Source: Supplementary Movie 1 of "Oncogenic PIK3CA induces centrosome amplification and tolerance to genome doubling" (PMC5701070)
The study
The authors made mice in which one endogenous copy of Pik3ca can be switched to the cancer hotspot mutation H1047R (p110α H1047R, which makes PI3K more active) by adding 4-hydroxytamoxifen (4-OHT). They study early effects of the mutation on cells, including on centrosomes and cell division.

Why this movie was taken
It is part of a live-imaging experiment following individual cells that have more than two centrosomes as they enter and go through mitosis, in mutant and wild-type cultures. This file shows mutant cells: primary mouse embryonic fibroblasts, Pik3ca H1047R+neo; Flpe-ERT2; GFP-Cent2. Green is centrin2-GFP; centrin2 is a component of the centriole, and a centrosome normally contains two centrioles. One panel, widefield fluorescence, green channel only. Filming began 48 h after 4-OHT and ran for 30 h at 37 °C, with an image every 15 min; the file has only 25 frames, so it is probably an excerpt, and its exact time window is not stated. No clock or scale bar is visible in the first and last frames.

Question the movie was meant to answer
What happens to a mutant cell with more than two centrosomes when it enters mitosis, and how does that mitosis end?

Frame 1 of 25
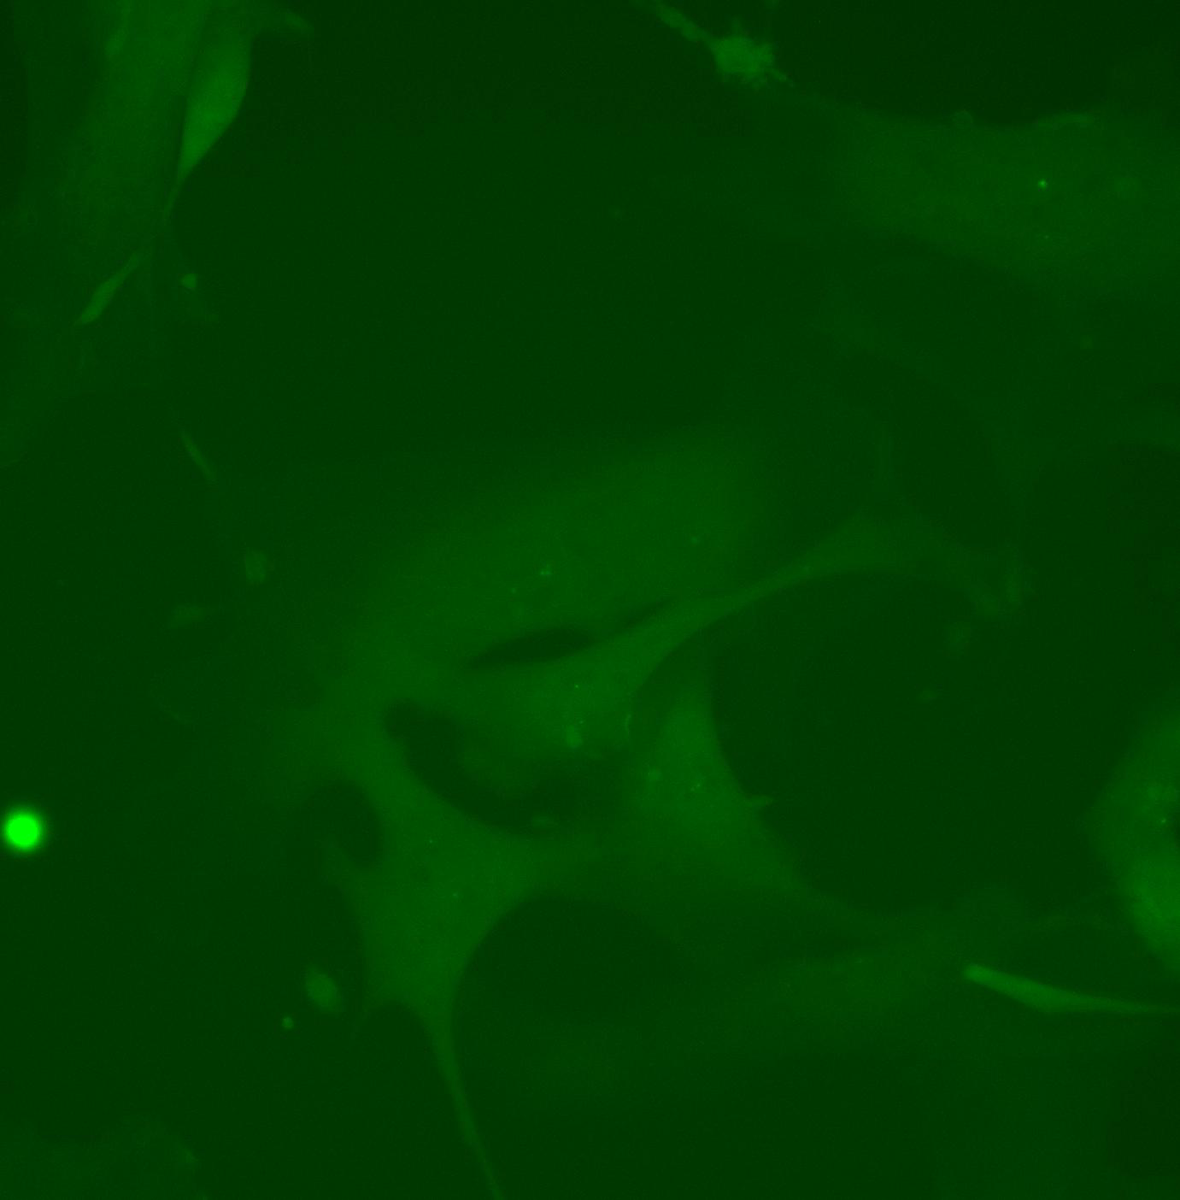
These are primary mouse embryonic fibroblasts in which one endogenous Pik3ca copy should by now encode the overactive H1047R enzyme, since 4-OHT was added at least 48 h ago. Centrin2-GFP marks centrioles, usually two per centrosome. A normal cell duplicates its single centrosome once per cycle, so it enters mitosis with two, and each organises one spindle pole. With extra centrosomes, a cell can form a multipolar spindle and divide chromosomes unequally, cluster the extras into two poles, or fail to divide; in other cells, clustering often rescues bipolar division. The film asks which route a mutant cell takes.

The cells are still in interphase: the fibroblasts in the central group are flat and spread, with long adherent processes, and none has rounded up as a dividing cell would. Centrin2-GFP also fills their cytoplasm as a diffuse pool, against which small puncta stand out. The lower cell of the group has two well-separated puncta, while the broad upper cell and its neighbours have several. Some of these are probably centrioles, but larger, blurrier spots could be aggregates or autofluorescent vesicles, and overlapping cells make ownership uncertain. Widefield imaging at this resolution may also merge paired centrioles, so I cannot yet say which cell carries more than two centrosomes.

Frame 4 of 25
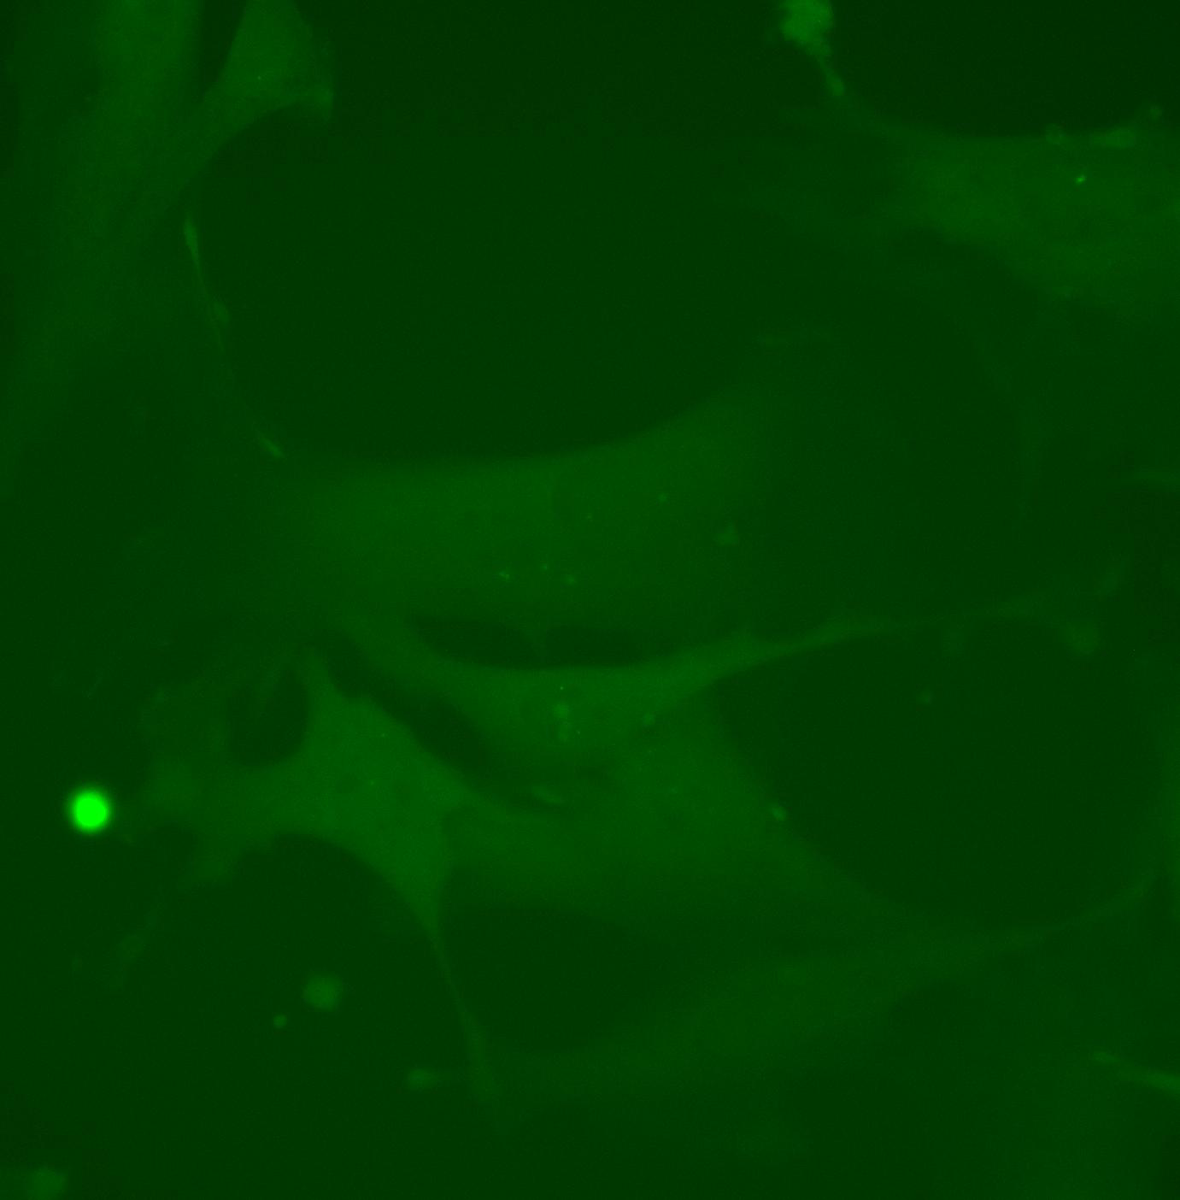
The fibroblasts are still in interphase and crawling, with no rounding or spindle formation over about 45 minutes if every image was kept. The lower cell of the group moves its body toward open substrate, spreading a broad, ragged lamella on that side while the long tail on its opposite flank shortens. Probably actin polymerisation pushes the front and myosin contraction helps pull in the rear. In other cells PI3K promotes such protrusion through Rac, but wild-type fibroblasts crawl too, so this cannot be credited to H1047R.

This cell's two centrin2-GFP puncta travel with it and keep roughly the same spacing, which favours real centrioles or centrosomes over debris. The broad upper cell now resolves into six sharp puncta, four in a loose row near its lower edge and two lying apart over the nucleus, besides a larger, blurred spot at its margin that is more likely an aggregate. A cell that has finished centriole duplication should hold four, so six would mean three centrosomes instead of two, although a small vesicle could mimic one of them. The puncta show no sign of gathering into poles.

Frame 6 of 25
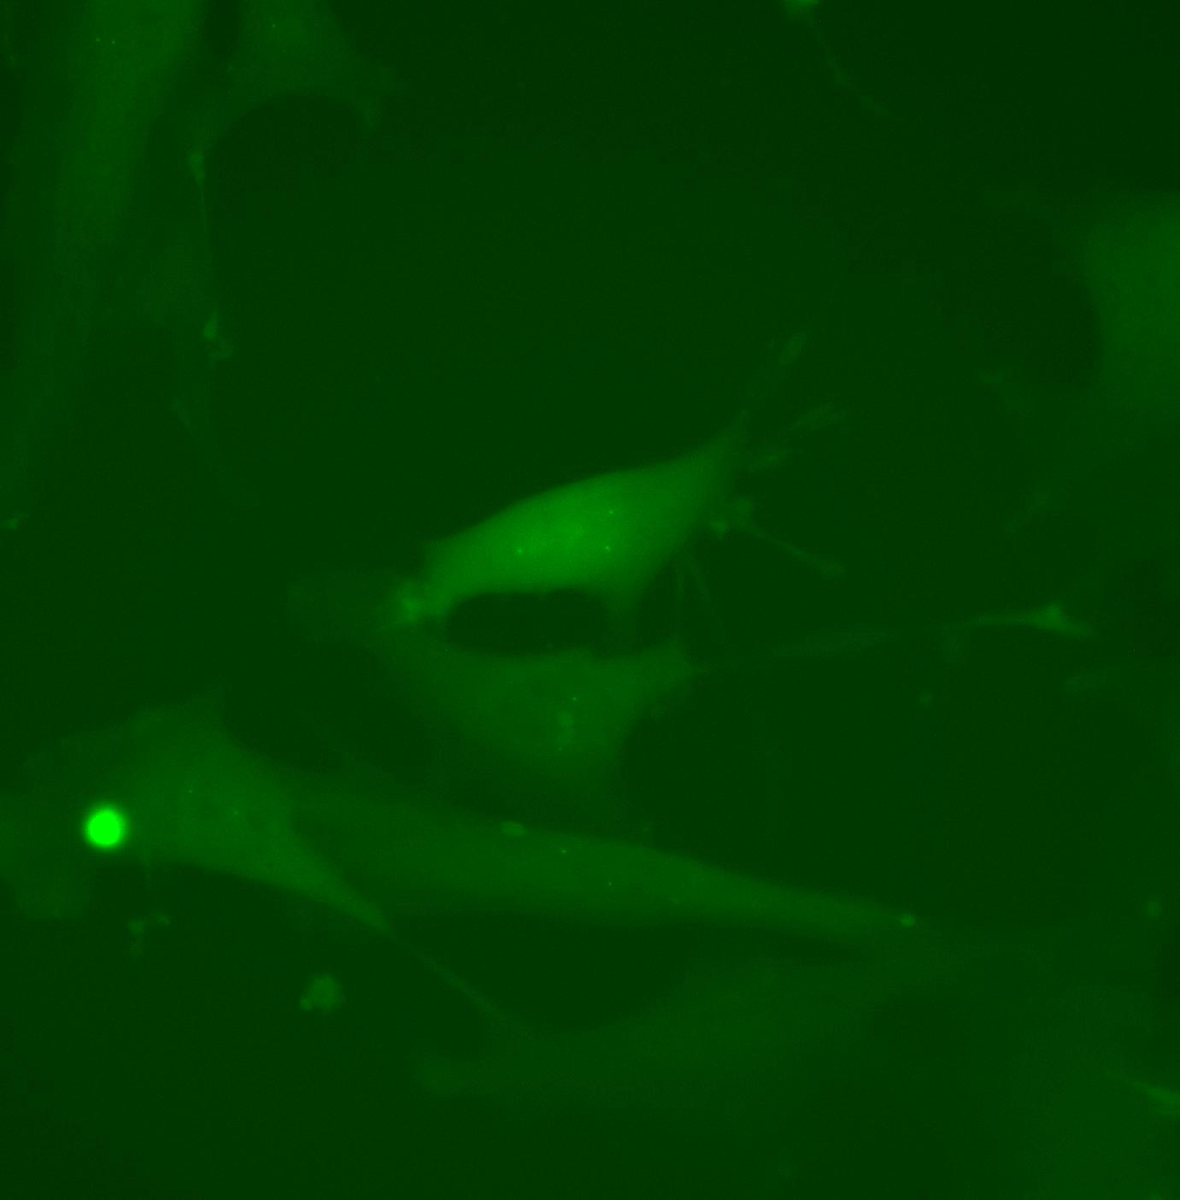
The broad upper fibroblast is probably entering mitosis. It pulls in both ends within a single frame interval (about 15 minutes if no images were skipped), becoming a compact spindle shape tethered by thin, branched retraction fibres. In other cells, Cdk1 activity loosens focal adhesions at mitotic entry (PMC9106588) while RhoA-driven myosin tightens the cortex. Contraction during migration could also shorten a cell, but withdrawal at both ends favours early rounding. The diffuse centrin2-GFP brightens most likely because the cell has thickened, not because it made more protein.

Its puncta also reorganise: the loose row first drew into a tight group, with six puncta in the cell still distinct, then only three sharp foci appeared well apart, one toward one end of the cell and two toward the other. This fits centrosomes being pushed apart, probably by Eg5 on microtubules. Six puncta becoming three foci suggests three centrosomes, each an unresolved centriole pair, which is one more than normal. Some foci could instead be single centrioles with others out of focus, and three separated centrosomes do not yet prove a tripolar spindle. The neighbours remain spread and migratory.

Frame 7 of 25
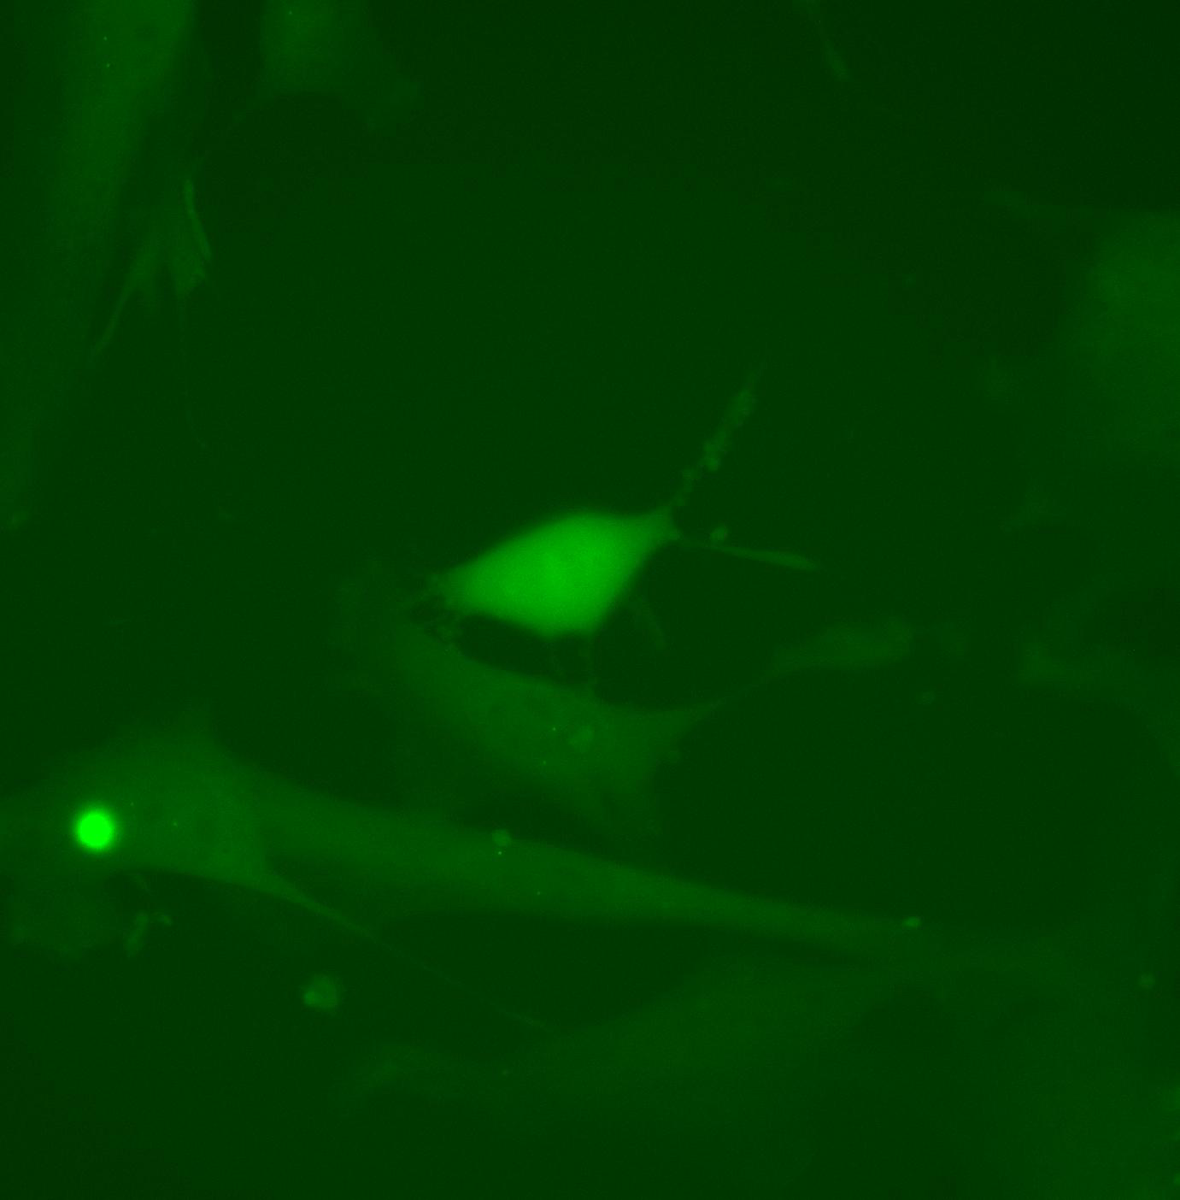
The upper fibroblast continues to round up, which strengthens the case for mitotic entry over migratory contraction. Its body shortens further and its lower edge bulges, while thin fibres still tether it to the substrate and toward the fibroblast lying directly beneath it. Cortical myosin tension and osmotic swelling probably drive this; in other cells, rounding makes room for the spindle, and retraction fibres help orient it and guide later respreading. One fibre now looks beaded, probably because its membrane is under tension with little cytoskeletal support.

The diffuse centrin2-GFP is brighter again, consistent with a thicker cell, and the three foci can no longer be seen. The centrioles have most likely risen out of focus or been masked by that glow, rather than disassembled. I therefore cannot tell whether the foci are clustering into two poles or staying apart, nor whether the nuclear envelope has broken down. The cell directly beneath, recognisable since the start by its long process and the blurred aggregates near its nucleus, stays spread with two sharp, separate puncta, as expected for interphase. It is a separate neighbour, not part of the dividing cell.

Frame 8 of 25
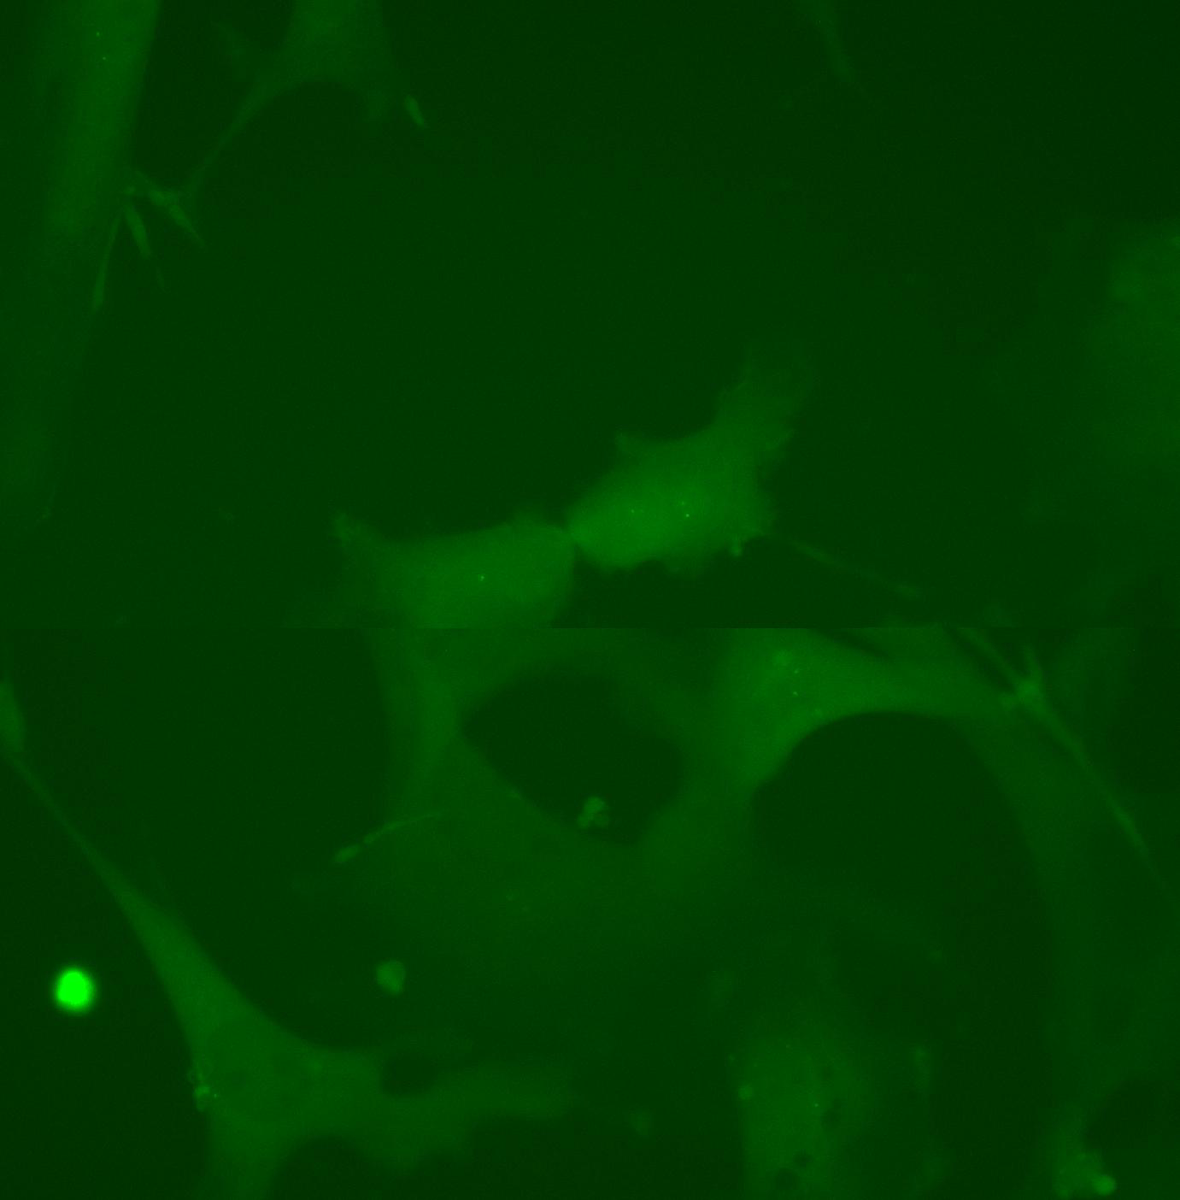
The upper fibroblast has divided, with two cell bodies joined at a narrow waist, probably the intercellular bridge left after an actomyosin ring constricts around the midzone. Both daughters are already flattening, and the right one spreads ruffled edges, which suggests that Cdk1 activity has fallen and adhesions are re-forming. Going from a rounded cell to this stage in 15 minutes is quick, but possible if the previous image caught the cell close to anaphase. The distant fibroblasts above moved about as much as in other intervals, so nothing shows that images were left out here. A splice cuts through the left daughter, and the part below it apparently belongs to another moment, so the lower neighbours cannot be followed.

Flattening makes the centrin2-GFP puncta visible again. The right daughter has a close pair plus a separate focus; the left shows one, a minimum because it is cut off. That resembles the earlier one-versus-two arrangement of foci and suggests a two-way division with unequal centriole inheritance, probably through clustering. Metaphase and anaphase were not seen, so a transient multipolar spindle cannot be excluded, and bridge regression is still possible.

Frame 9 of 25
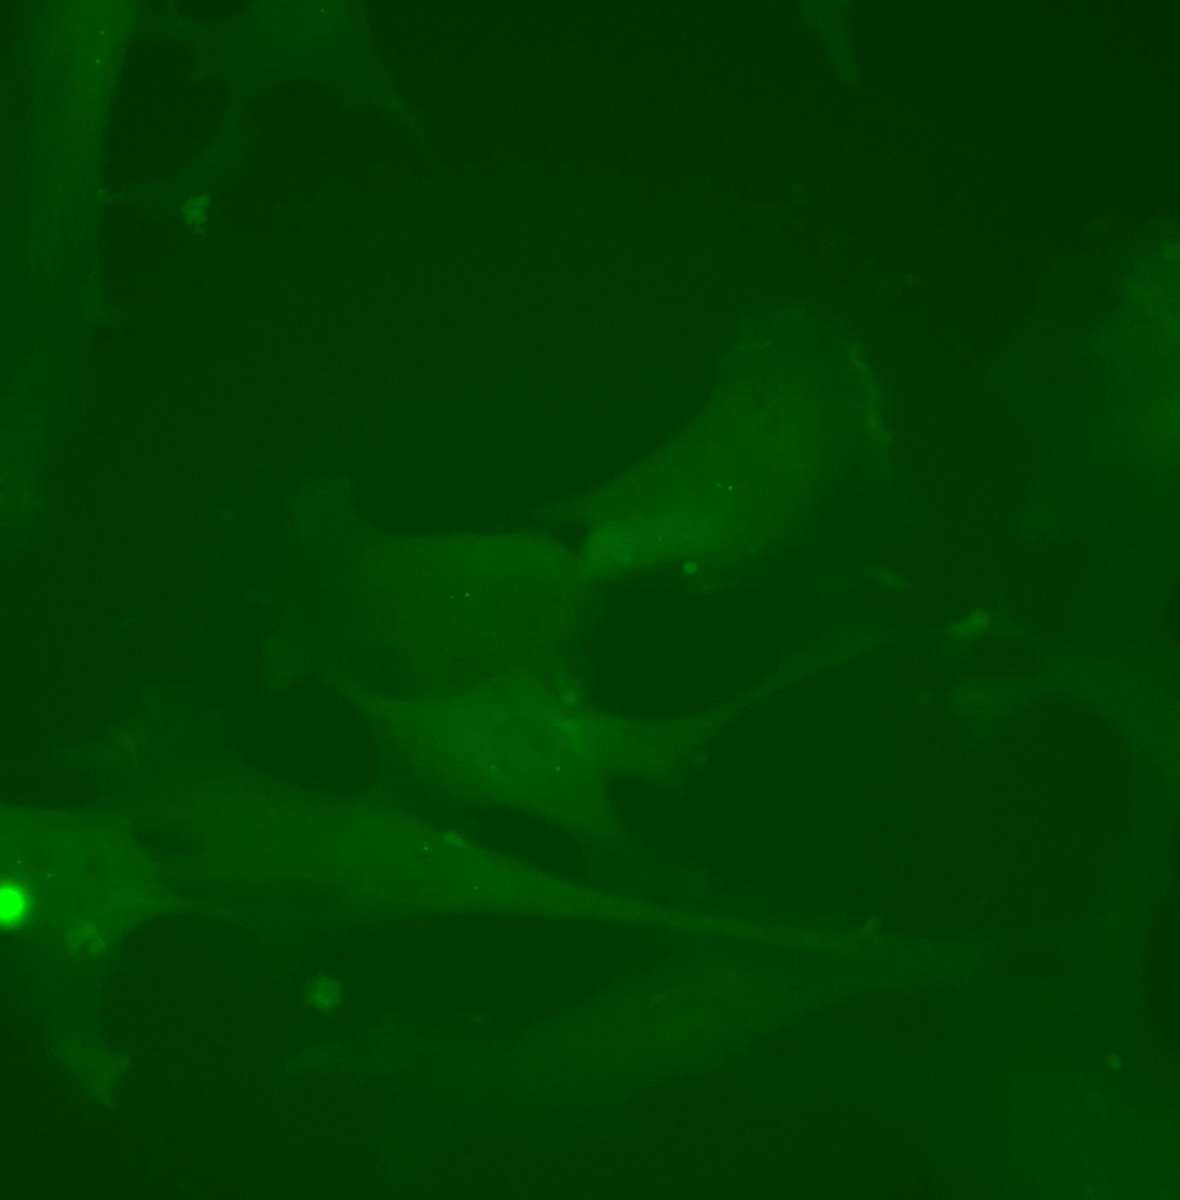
The daughters are leaving mitosis and re-spreading as migratory interphase cells. The right one extends a broad, thin lamella away from its sister, probably through Rac-driven actin assembly as adhesions re-form. They still touch at the narrow junction, so the bridge may persist and abscission cannot be judged.

The whole field is visible again, and it supports a two-way division. The compact cell lying against the left daughter is the spread neighbour that already sat beneath the rounded mother: it has the same long process, the same bright aggregates near its nucleus and two separated centrin2-GFP puncta. It was in interphase throughout, so it is not a third daughter from a tripolar division. The elongated cell below it, with a ragged lamella and a long tail, is another neighbour that had stretched out beneath the group, while the lower cell followed at first has crawled aside toward the bright debris.

The left daughter now shows a close pair, one punctum bright and one dim, as expected for one centrosome with two centrioles. The right daughter keeps its close pair, but its separate focus is no longer clear, probably because of focus or pairing. Unequal centriole inheritance remains possible, but unresolved.

